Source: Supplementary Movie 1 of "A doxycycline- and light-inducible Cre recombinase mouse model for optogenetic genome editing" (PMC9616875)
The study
The authors engineer a Cre recombinase, DiLiCre, meant to be controlled by two locks: doxycycline to express it, and violet light to cut it from the ERT2 domain intended to hold it in the cytoplasm. They test versions in cell lines, organoids and mice.

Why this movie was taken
It tests version DiLiCre1.0 in cultured HEK293T cells stably carrying DiLiCre1.0 and a Cre reporter, given doxycycline. Cells in the black box (drawn on the bright-field panel) received a single 405 nm pulse (1.6 mW/mm2, 45-90 s). Six panels, left to right: bright field; DiLiCre1.0 (green, fluorescence of its PhoCl part); mTq2 (cyan, membrane mTurquoise2, the unrecombined reporter); nRFP (red, nuclear RFP, designed to be expressed only after Cre recombination); merge of mTq2 and nRFP; merge with bright field. Confocal time-lapse; printed clock (hh:mm) runs from 00:40 to 71:04, about 12 min per frame by the clock. Clock zero is not defined. Scale bar 100 µm.

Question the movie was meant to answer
Does the reporter state of the cells change over about three days, and if so, when, and where relative to the illuminated box?

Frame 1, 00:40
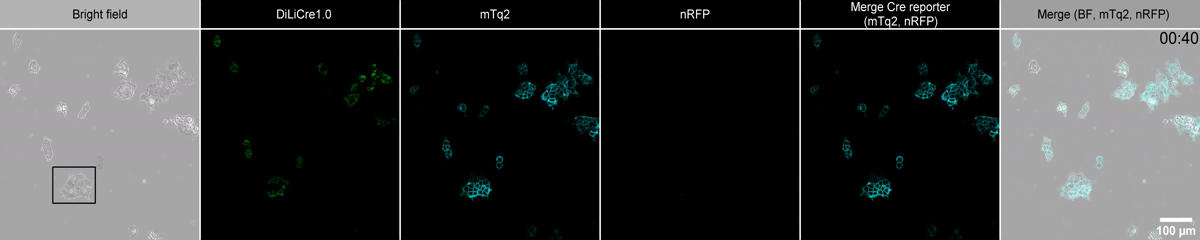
These HEK293T cells carry a recombinase under two locks and a DNA reporter of its activity. Doxycycline induces DiLiCre1.0, in which PhoCl links Cre to ERT2. In animal cells generally, unliganded ERT2 is held in the cytoplasm by chaperones such as Hsp90, away from the genome. Violet light should break PhoCl, freeing Cre to enter the nucleus and recombine its loxP sites, switching the cell from membrane mTurquoise2 to nuclear RFP. That switch is heritable, but it should appear late, because RFP must be transcribed, translated and matured, while existing mTurquoise2 is lost only by turnover and dilution through division.

At this point the reporter appears unrecombined everywhere: mTq2 outlines the cells in small adherent islands, inside and outside the box, and no nRFP is detectable. DiLiCre1.0 is already expressed, but unevenly. The boxed island and parts of the largest colony show it, two small groups just outside the box show it about twice as brightly as the boxed island, and several other mTq2-positive islands barely show it, probably reflecting variable induction or transgene expression. PhoCl loses its green fluorescence when cleaved (PMC6997547), so the signal in the box suggests that intact fusion remains there, though the frame cannot say whether the pulse has been given. The unlit islands are the control: nRFP appearing there would mean the light lock leaks.

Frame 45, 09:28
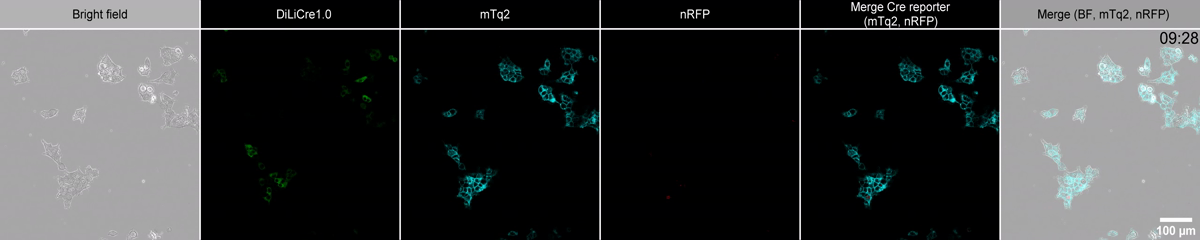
The first reporter switch is probably becoming visible, and it is in the illuminated island: a faint nRFP spot, detectable from about 07:00, is clear at 09:28, while no convincing nRFP appears in the other islands. Freed Cre has presumably recombined the reporter there, with the delay covering RFP production and maturation. One dim cell cannot yet exclude chance leak. The island remains strongly outlined by mTq2, as expected if protein made before recombination persists.

DiLiCre1.0 is still bright in several cells of this island, so intact fusion remains or is being replenished by doxycycline-driven synthesis; cleavage cannot be read from this signal alone.

The cells are also motile. The large unlit colony splits into smaller clusters, whereas a small neighbouring group, a rounded pair at the start, elongates, moves and meets the boxed island. A second island stretches toward it too. From here on, position alone will not prove which cells were illuminated.

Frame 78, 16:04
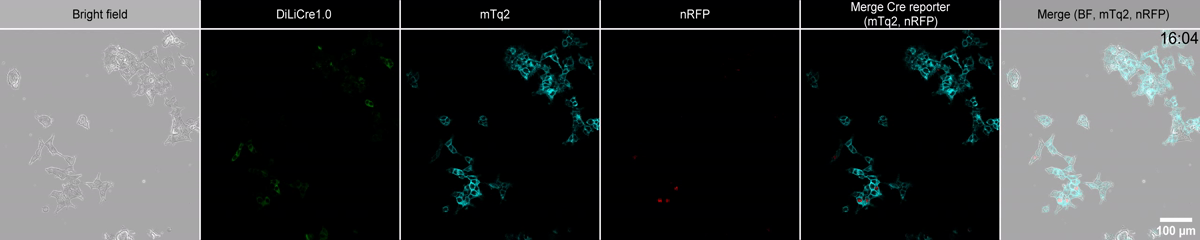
More cells have now switched the reporter, and the switch still clusters at the illuminated island. The single nRFP nucleus brightens and is joined by others, faint from about 12:40 and obvious from 14:00, giving three clear nuclei there by 16:04. The large unlit colony, which also carries DiLiCre1.0, shows no convincing nRFP, so light-dependent Cre release explains these three better than chance leak. The two adjacent positive nuclei become visible hours apart, the second rising slowly while the first stays bright, so separate events or different RFP delays are likelier than a division of one positive cell.

A fainter fourth nucleus is different. It emerges from about 09:40 at the far end of the small DiLiCre1.0-rich group that started outside the box, before that group touches the island. The group's near end meets the island at about 10:30 and the last thread parts by about 12:30, but the positive cell stays at the other end and moves away from the island. It is therefore probably a light-independent leak, or a response to stray light, rather than a migrant from the box.

The former rounded pair's group, which also met the island, pulls free on the opposite side between about 15:15 and 16:00, perhaps carrying contacted cells with it. Most of the island keeps its mTq2, so switching remains sparse. DiLiCre1.0 dims in lit and unlit islands alike, arguing against cleavage as the sole cause. The unlit clusters meanwhile spread and reconnect, so their earlier splitting was temporary.

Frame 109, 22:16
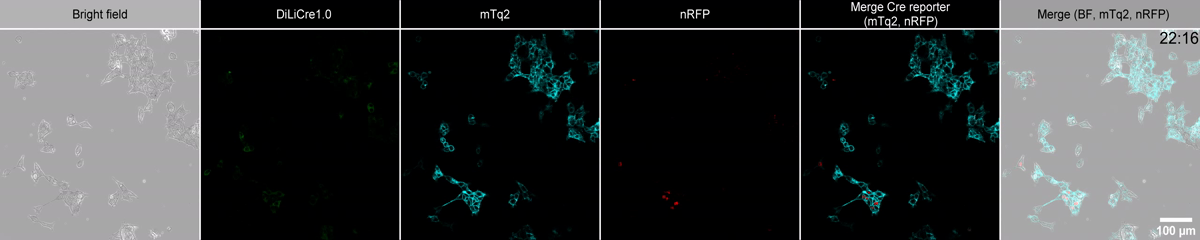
The recombined population is growing, still mainly in cells of the illuminated island. Its nRFP nuclei stay at roughly two or three until about 19:00, then form a tighter group of about five by 22:16. The additions could be cells whose RFP has only now matured, or daughters of earlier positives, since recombination is inherited; no division can be traced here. Counts also dip as nuclei leave focus.

The outlying positive cell persists farther from the island, with little mTq2 around it. This may be loss of old reporter protein, or simply low expression. One or two dim-mTq2 cells also leave the island's upper side, without clear nRFP.

Unlit colonies keep their mTq2 and rearrange: a gap closes, another opens, and a small group detaches. Very faint nRFP specks there could be early leak, but are too weak to call. DiLiCre1.0 is now dim nearly everywhere, so it still cannot report cleavage.

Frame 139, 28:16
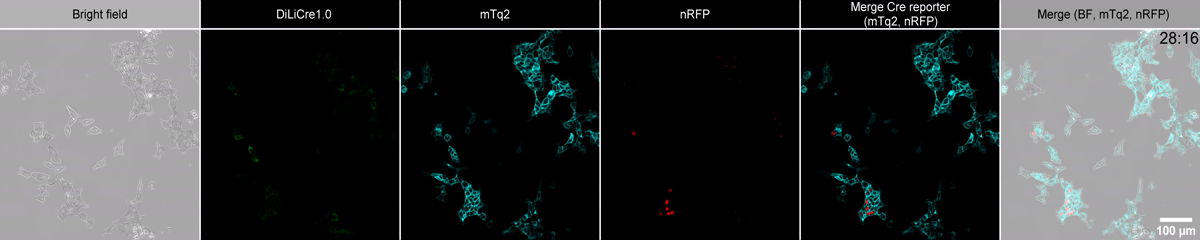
The recombined population in the illuminated island holds steady rather than expanding quickly. About four or five nRFP nuclei are visible for most of the interval, and six by 28:16, hardly more than at 22:16. Late RFP maturation, slow division or a nucleus entering focus could each add the extra one. Many neighbours keep strong mTq2 without nRFP, so a single pulse probably left much of the island unswitched.

The outlying positive cell keeps its nRFP, as expected of a permanent DNA change. It travels steadily for some tens of micrometres from about 23:30 and settles against another mTq2-positive group. A DiLiCre1.0 signal now roughly coincides with it, perhaps newly made fusion.

On the island's other side, the group that touched it earlier and then pulled free merges into the neighbouring unlit island by about 26:30. That island therefore now includes cells that were in contact with illuminated ones.

In the large unlit colony, an nRFP speck near its edge stands out at 27:16 but fades by 28:16, so leak remains unproven there. Its cells still carry mTq2 as they close an internal gap, while the lower lobe narrows to a thin link and the neighbouring cluster spreads into strands.

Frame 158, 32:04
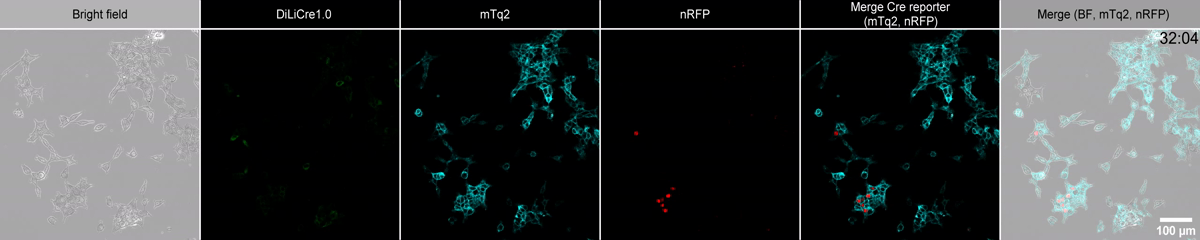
The recombined population keeps its switched state without clearly expanding. The illuminated island again shows six nRFP nuclei, one of them dim, as at 28:16, but they are now more loosely spaced, so the positive cells are rearranging among neighbours that keep mTq2 and lack nRFP. With no net gain over nearly four hours, there is no sign of a new wave of recombination; slow division or focus changes could hide small additions. The outlying cell also stays nRFP-positive, with little mTq2 around it, and hardly moves.

In the large unlit colony, faint nRFP specks recur between about 30:16 and 31:28, then are barely detectable by 32:04. Their recurrence makes weak leak more plausible, though nuclei drifting through focus or background could also explain it.

This colony's lower lobe breaks up: its links stretch into thin strands, one group separates along the side, and a few cells are left trailing below. Contacts between these HEK293T cells evidently yield readily to their own pulling and migration, while mTq2 persists.

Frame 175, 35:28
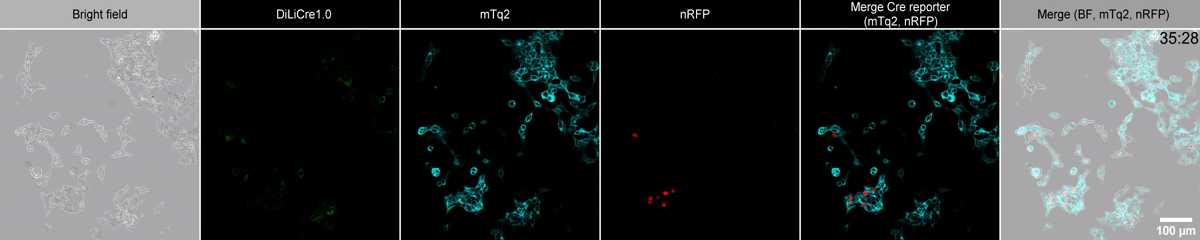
The recombined population is holding its state without clear recruitment. The illuminated island keeps six nRFP nuclei throughout, and a seventh, very faint signal flickers near its upper side from about 32:50, too weak to call. The nuclei spread apart as the island stretches and reshapes, and many mTq2-positive neighbours remain nRFP-negative. Cre freed by the single pulse has probably finished acting in most cells, although low-level recombination too weak to detect remains possible.

Unswitched cells do seem to be proliferating. A lone mTq2 cell between the islands rounds up near 33:16 and is a doublet by 33:52. Another, pulling away from the illuminated island, becomes a closely apposed pair by about 34:16. Both look like divisions, and neither pair shows nRFP, as expected for an unrecombined reporter passed to daughters.

The outlying nRFP cell persists as a rounded mTq2 cell joins its group, while the branched strand below retracts toward a single process. In the unlit colony, faint nRFP specks return around 32:40–33:52 and fade again, so leak remains unresolved.

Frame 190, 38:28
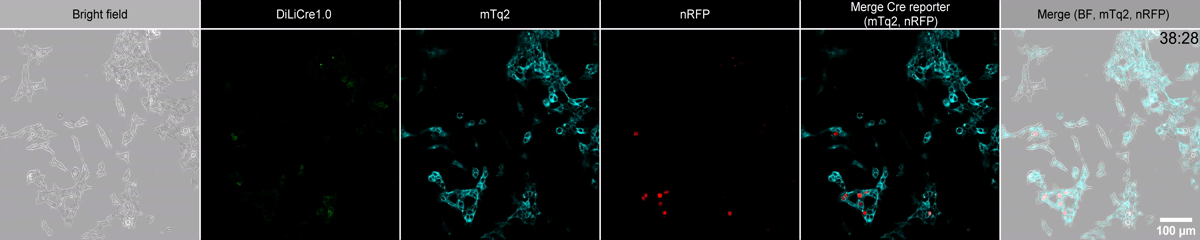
A nRFP signal now appears in the neighbouring island beyond the illuminated one, faint by 36:28, clear at 37:04, nearly gone at 37:28–37:40 and bright again at 38:28. RFP cannot be lost and remade so quickly, so the source is probably crossing the focal plane. If it is a recombined nucleus, it could reflect light-independent Cre activity, or a cell arriving with the group that had touched the illuminated island. But it overlaps bright DiLiCre1.0 and mTq2, unlike most positive nuclei, so a compact dying cell with broad fluorescence is also possible; persistence will decide.

The illuminated island keeps about six nRFP nuclei. Its cells open a central gap and extend an arm upward, so the positive nuclei end up around the gap: rearrangement without a clear gain. The outlying nRFP cell also persists.

Unswitched cells keep dividing. Two rounded mTq2-positive cells between the islands become doublets by about 37:04, and a third looks double soon after, none with nRFP. The large unlit colony again shows only faint, unresolved nRFP specks.

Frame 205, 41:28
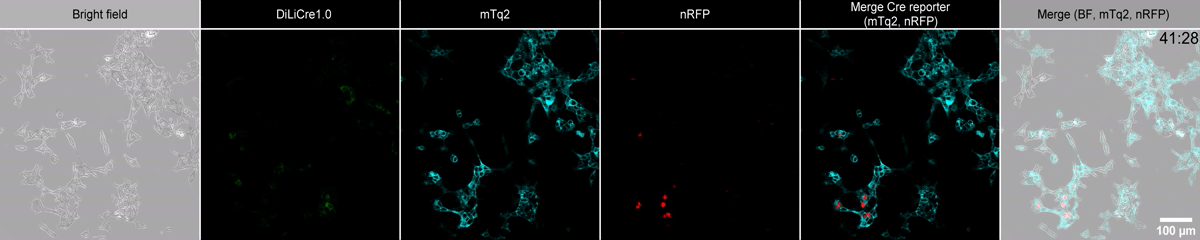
The nRFP signal in the neighbouring island comes and goes rather than settling. It flickers from 39:04 to 39:52 and is undetectable from 40:28 onward, even though the island keeps its mTq2. Changes within one or two frames are far too fast for RFP synthesis or turnover, so something already fluorescent is probably crossing the focal plane. A recombined nucleus fits that. So does a compact dying cell, because the signal lies over some of the field's clearest remaining DiLiCre1.0 and bright mTq2.

In the illuminated island, the central gap collapses and the nRFP nuclei crowd together. A seventh, seen only as a faint flicker before, becomes distinct at its upper side by 41:28. It could be a nucleus settling into focus or a cell whose RFP is only now accumulating. The outlying cell dims but remains detectable. A very faint nRFP speck appears in a distant unlit group from 40:28, too weak to call.

Unswitched cells keep dividing and migrating. Between the islands, an mTq2-positive cell rounds up at 39:04 and is a doublet by 39:28. The pair joins neighbours in a chain that reaches the large colony by about 41:04, then thins as its lower cells bunch together, so these contacts remain easily remodelled.

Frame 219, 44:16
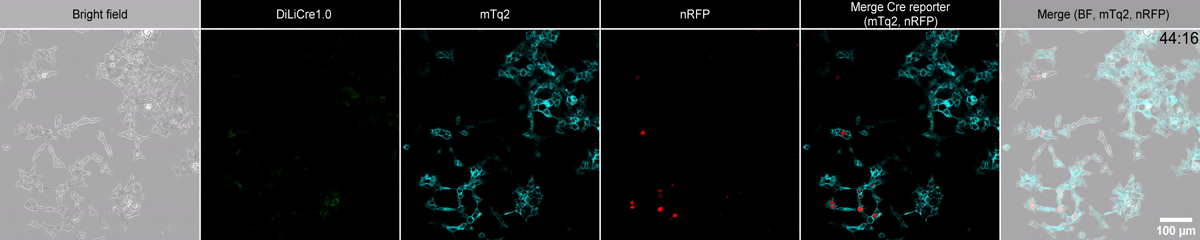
A recombined cell divides, so the switch is now seen passing to daughters. In the illuminated island, one bright nRFP cell beside the central gap rounds up inside an mTq2 ring at about 43:40, and by 44:16 two dimmer nRFP nuclei sit side by side in its place. A second positive cell, lower in the island, rounds and dims from about 43:50, perhaps entering mitosis too. The island now holds about eight nRFP nuclei. Its gap reopens from about 42:28 and its cells stretch into a broken ring, dispersing the crowded nuclei.

The outlying nRFP nucleus brightens again, so its earlier dimming was probably focus, not loss of reporter. It now lies within an elongated, mTq2-outlined group, so loss of old mTq2 cannot be inferred there. The neighbouring island shows only brief nRFP flickers at about 42:04 and 42:40, nothing lasting. The distant speck persists faintly beside a refractile cell, so autofluorescence from a dying cell is possible.

The chain from the illuminated island loses its link by about 42:28, while a small unlit cluster rejoins the large colony. At that colony's edge, a rounded mTq2 cell at 41:52 becomes an apparent doublet by 42:52, probably another division without nRFP.

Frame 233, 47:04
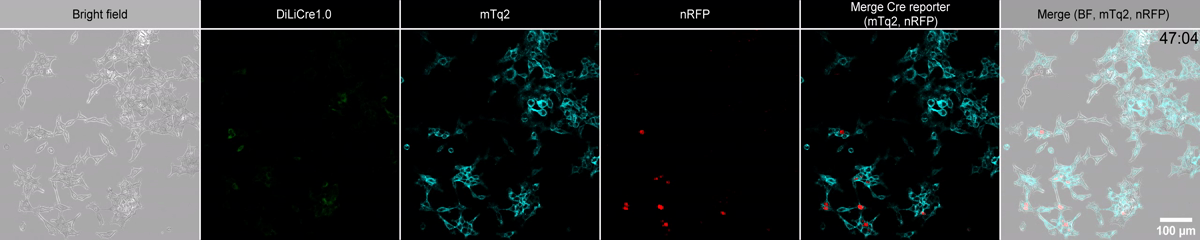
The recombined population has grown by division. The illuminated island now holds about eight or nine nRFP nuclei: the two sisters born near 44:16 stay together in the upper group, and beside the bright nucleus in the lower group two dim nuclei replace the cell that rounded up there, probably its daughters. One of these dim nuclei starts to move away along the lower cells by 47:04. The broken ring separates as the upper cells contract into a compact cluster and the lower cells stretch away. The outlying nucleus persists, bright.

A nRFP signal is again present in the neighbouring island, clear at 46:04, barely detectable at 46:40 and clear again by 47:04. It no longer coincides with strong DiLiCre1.0, so it looks more like a recombined nucleus moving in and out of focus, though continuity with the earlier signal cannot be shown. It could reflect leak or arrival of a switched cell. The distant speck instead fades away by 47:04, as expected of transient autofluorescence rather than stable recombination.

In the large unlit colony, the descending strand loses its link by about 45:16, leaving a small mTq2-positive group. A lone cell beside the illuminated island stays rounded from 45:40 without becoming a doublet, perhaps in slow mitosis or detaching.

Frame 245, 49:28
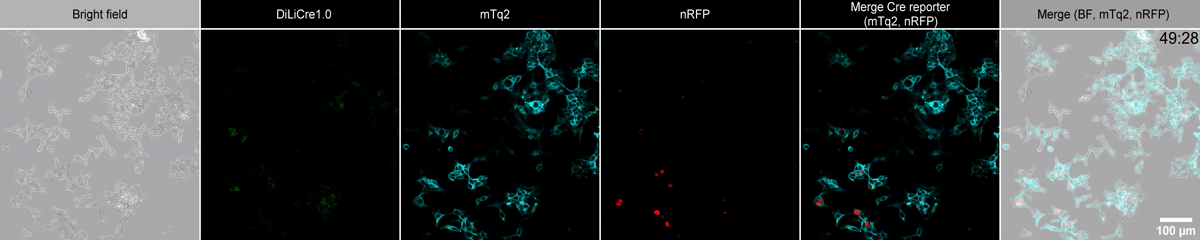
The recombined cells keep their switch while two of their lineages disperse. The illuminated island still holds about eight nRFP nuclei: three stay with its upper cluster and brighten, while the others remain with the scattered cells below. The dim nucleus leaving the lower group keeps moving away toward the neighbouring island's side, so a switched cell is now clearly emigrating from the lit island.

The outlying nucleus changes abruptly from about 48:50: its bright disc becomes a crescent, and by 49:28 two fainter nRFP spots lie close together in its place. Division is the likeliest reading, and a loss of focus could add to the dimming.

In the neighbouring island, nRFP keeps returning near the same place, clear at 48:16 and 49:04, faint between and at 49:28. This recurrence favours a recombined nucleus crossing the focal plane over a dying cell, but its origin, leak or migration, remains open.

The large unlit colony remodels without a convincing switch. Its rounded, mTq2-rich central cells pack into a tight clump as a gap opens beneath, bordered by a thin cellular bridge. Cells below briefly join the colony, then hang by a thinning strand. A new nRFP speck beside a small cell at 49:28 is too brief to call.

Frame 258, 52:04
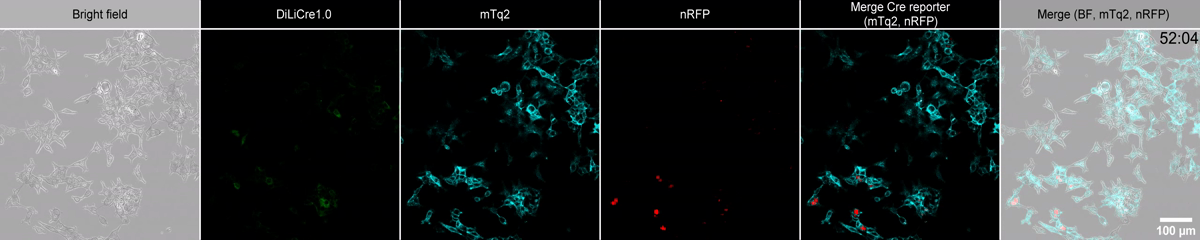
The illuminated island's recombined cells keep their switch, with about eight nRFP nuclei still spread among its clusters. The emigrating nRFP cell moves along the field's lower edge and is lost there from about 51:16.

The outlying pair of nRFP spots fades after about 50:16 and is barely detectable by 52:04. The mTq2 of its whole group blurs at the same time, so movement out of focus is likelier than death or loss of the switch.

In the neighbouring island, nRFP persists intermittently and appears as two faint spots by 52:04, perhaps a second nucleus coming into focus or daughters of one recombined cell. The brief speck seen at 49:28 is already gone by 49:52, so it was not a stable switch. In the large unlit colony, however, a faint nRFP streak stays beside one lower cell from 50:40 to 52:04, and others recur near its top. Weak leak remains possible, but none has a convincing nuclear shape.

This colony also loosens: the bridge beneath its gap breaks into separate cells, and its central clump thins out. At its edge, a small rounded mTq2 cell separates from a larger one and becomes an apparent doublet by 52:04, probably dividing without nRFP.

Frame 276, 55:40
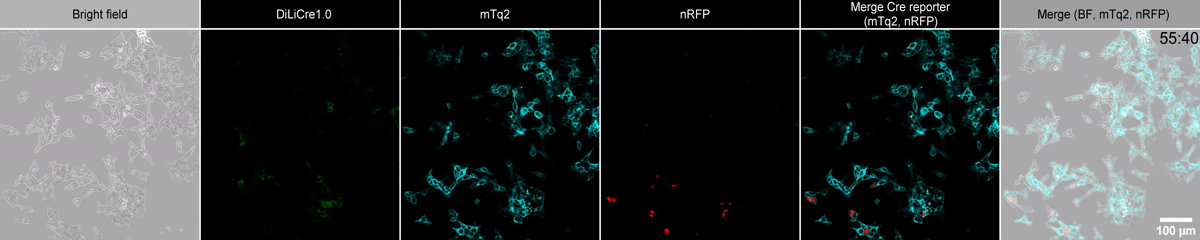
The recombined lineages reappear outside the illuminated island. The outlying pair returns from about 53:30, two small nRFP spots where the pair faded, as expected of nuclei with a permanent switch that had left focus. The emigrating nRFP cell is back at the field's lower edge by about 52:40 and is by 55:40 well separated from the lit island, on the way to its neighbour.

The neighbouring island also appears to contain recombined cells. Two nRFP spots are seen together at 53:16, and three or four are visible by 55:40. Such recurrence fits stable nuclei crossing focus. They could be daughters of one switched cell, though no division is seen, and leak or arrival from the lit island both remain possible. One spot lies over bright DiLiCre1.0 and mTq2, unlike nuclei in the lit island, so a compact dying cell is not excluded for that one.

The illuminated island keeps about eight nRFP nuclei. In the large unlit colony, a strand to the right-hand cluster breaks by 52:40, and the cells below the central clump link up around a gap by 55:40, without lasting nRFP. The small doublet from 52:04 is no longer separate by 53:16; it may have tucked against its larger neighbour, leaving that division unconfirmed.

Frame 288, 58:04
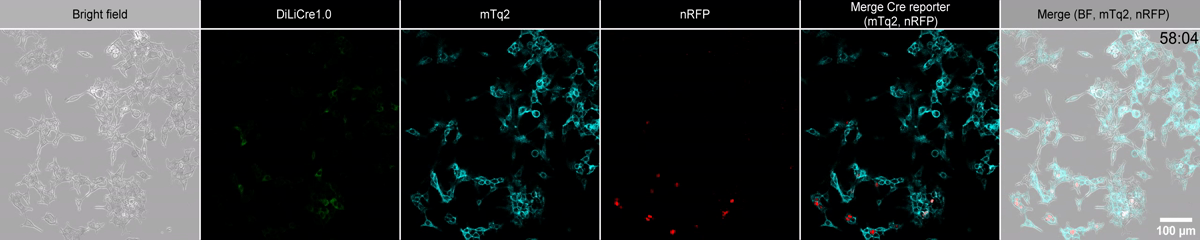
The recombined cells keep their switch wherever they now sit. In the neighbouring island, one nRFP spot stays bright through almost every frame while others beside it come and go, as expected of fluorescent objects at different depths. The illuminated island still holds about eight nRFP nuclei with no clear gain. The emigrating cell keeps its nRFP between the two islands. The outlying pair persists too: its two spots alternate in brightness, and the upper one stands out by 58:04.

Unswitched cells keep remodelling the large colony. Two mTq2-rich cells round up above its gap but stay joined by a thinning neck, while a cell above stretches and links them to the upper cluster by about 57:40. The cells along the gap's other side lose distinct outlines, probably spreading flat or leaving focus. Below the gap, a cell rounded at 56:04–56:28 appears as a small doublet by 56:52–57:16, probably another division without nRFP. Farther down, one cell stays round throughout, too long for an ordinary mitosis, so it may be arrested or loosely attached.

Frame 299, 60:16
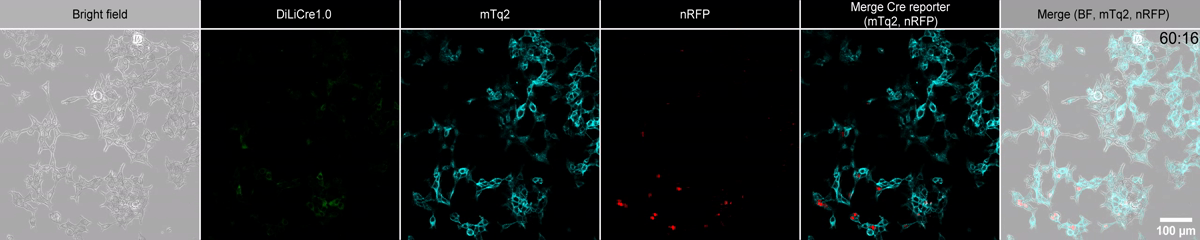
A recombined cell from the illuminated island reaches the neighbouring one. The emigrating nRFP cell touches a thin process from that island by about 58:50 and sits beside it at 60:16, roughly 100 µm from where it left its group, still nRFP-positive. So some nRFP in the neighbouring island's surroundings comes by migration, although the first signals within that island appeared long before this cell arrived.

The illuminated island keeps about eight nRFP nuclei, some in close pairs. Its neighbour shows two or more spots around 59:04–59:28 and a varying number after, again fitting nuclei at different depths. The outlying pair persists far above the illuminated island, its lower spot now the brighter.

Below the large colony's gap, the rounded cell I thought might be arrested becomes an mTq2-outlined doublet by 58:28, so prolonged mitosis now looks likelier; the pair then flattens, without nRFP. The two necked cells above the gap draw toward the cell overhead by 59:04, then separate into tapered cells, probably as their contacts yield to tension and they respread, though late cytokinesis is possible.

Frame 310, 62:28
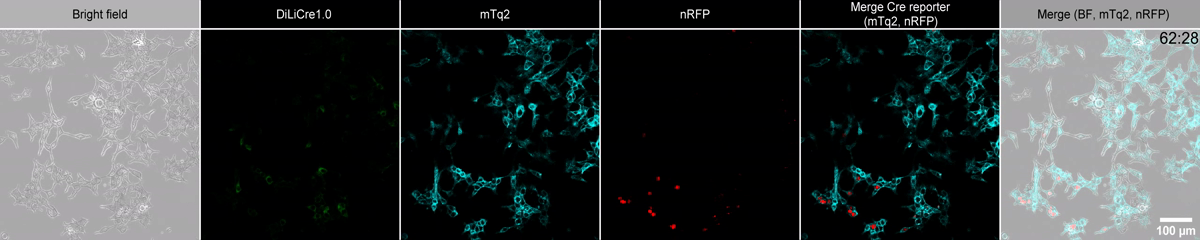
The recombined population in the illuminated island is edging up again: about nine nRFP nuclei are resolved by 62:28, after about eight at 60:16. Another division or a nucleus entering focus could explain the extra one. The cells stretch into a tall column on one side and the nuclei regroup. In the neighbouring island, nRFP spots alternately brighten and fade and are faint by 62:28, while the immigrant cell stays positive at its flank. The lower spot of the outlying pair far above the illuminated island persists in every frame, brightest near 61:30, and the upper one is weak; persistence supports true recombined nuclei there.

In the large unlit colony, the strand tethering the gap's paired cells to the cluster overhead breaks by about 61:28. The freed cells become rounder, consistent with lost tension, while the cluster elongates. Nearby, a small mTq2-positive cell compacts at 61:28–61:40 and looks like a pair by 62:28, possibly a division. A nRFP speck beside it vanishes by then, so it is not evidence of a stable switch.

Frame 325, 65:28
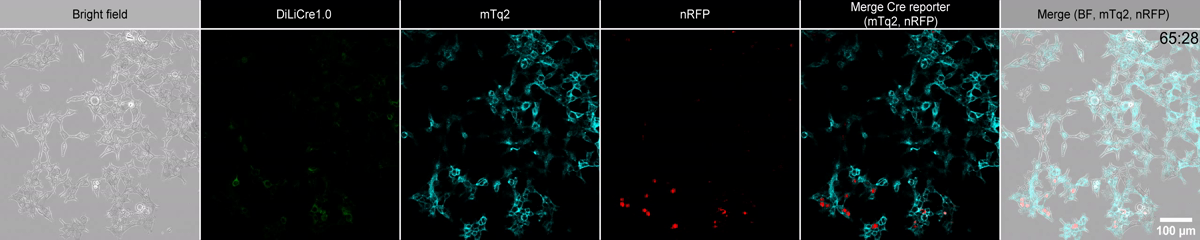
The recombined population is at its most conspicuous so far, and the main gain is in the neighbouring island. Its nRFP spots are mostly weak at 62:28, brighten around 63:28–63:52, dim by 65:04, then four or more are clear together at 65:28. A jump within one or two frames is too fast for new recombination plus RFP maturation, so objects already fluorescent are probably entering focus. One of the positives at its flank is the immigrant cell from the illuminated island; the others had appeared before it arrived, so for them leak or earlier migration remains open. The illuminated island holds about nine nRFP nuclei, some closely grouped, without a clear further rise. The outlying pair dims toward 65:28 but does not disappear.

In the unlit colony, the freed pair above the gap touches again by 63:04, stretches into an arch at 63:52, then rounds and separates, so the contact was transient. The cluster overhead bridges toward its right-hand neighbour. Below, one of two rounded mTq2-positive cells becomes an apparent doublet by 65:04, possibly dividing without nRFP.

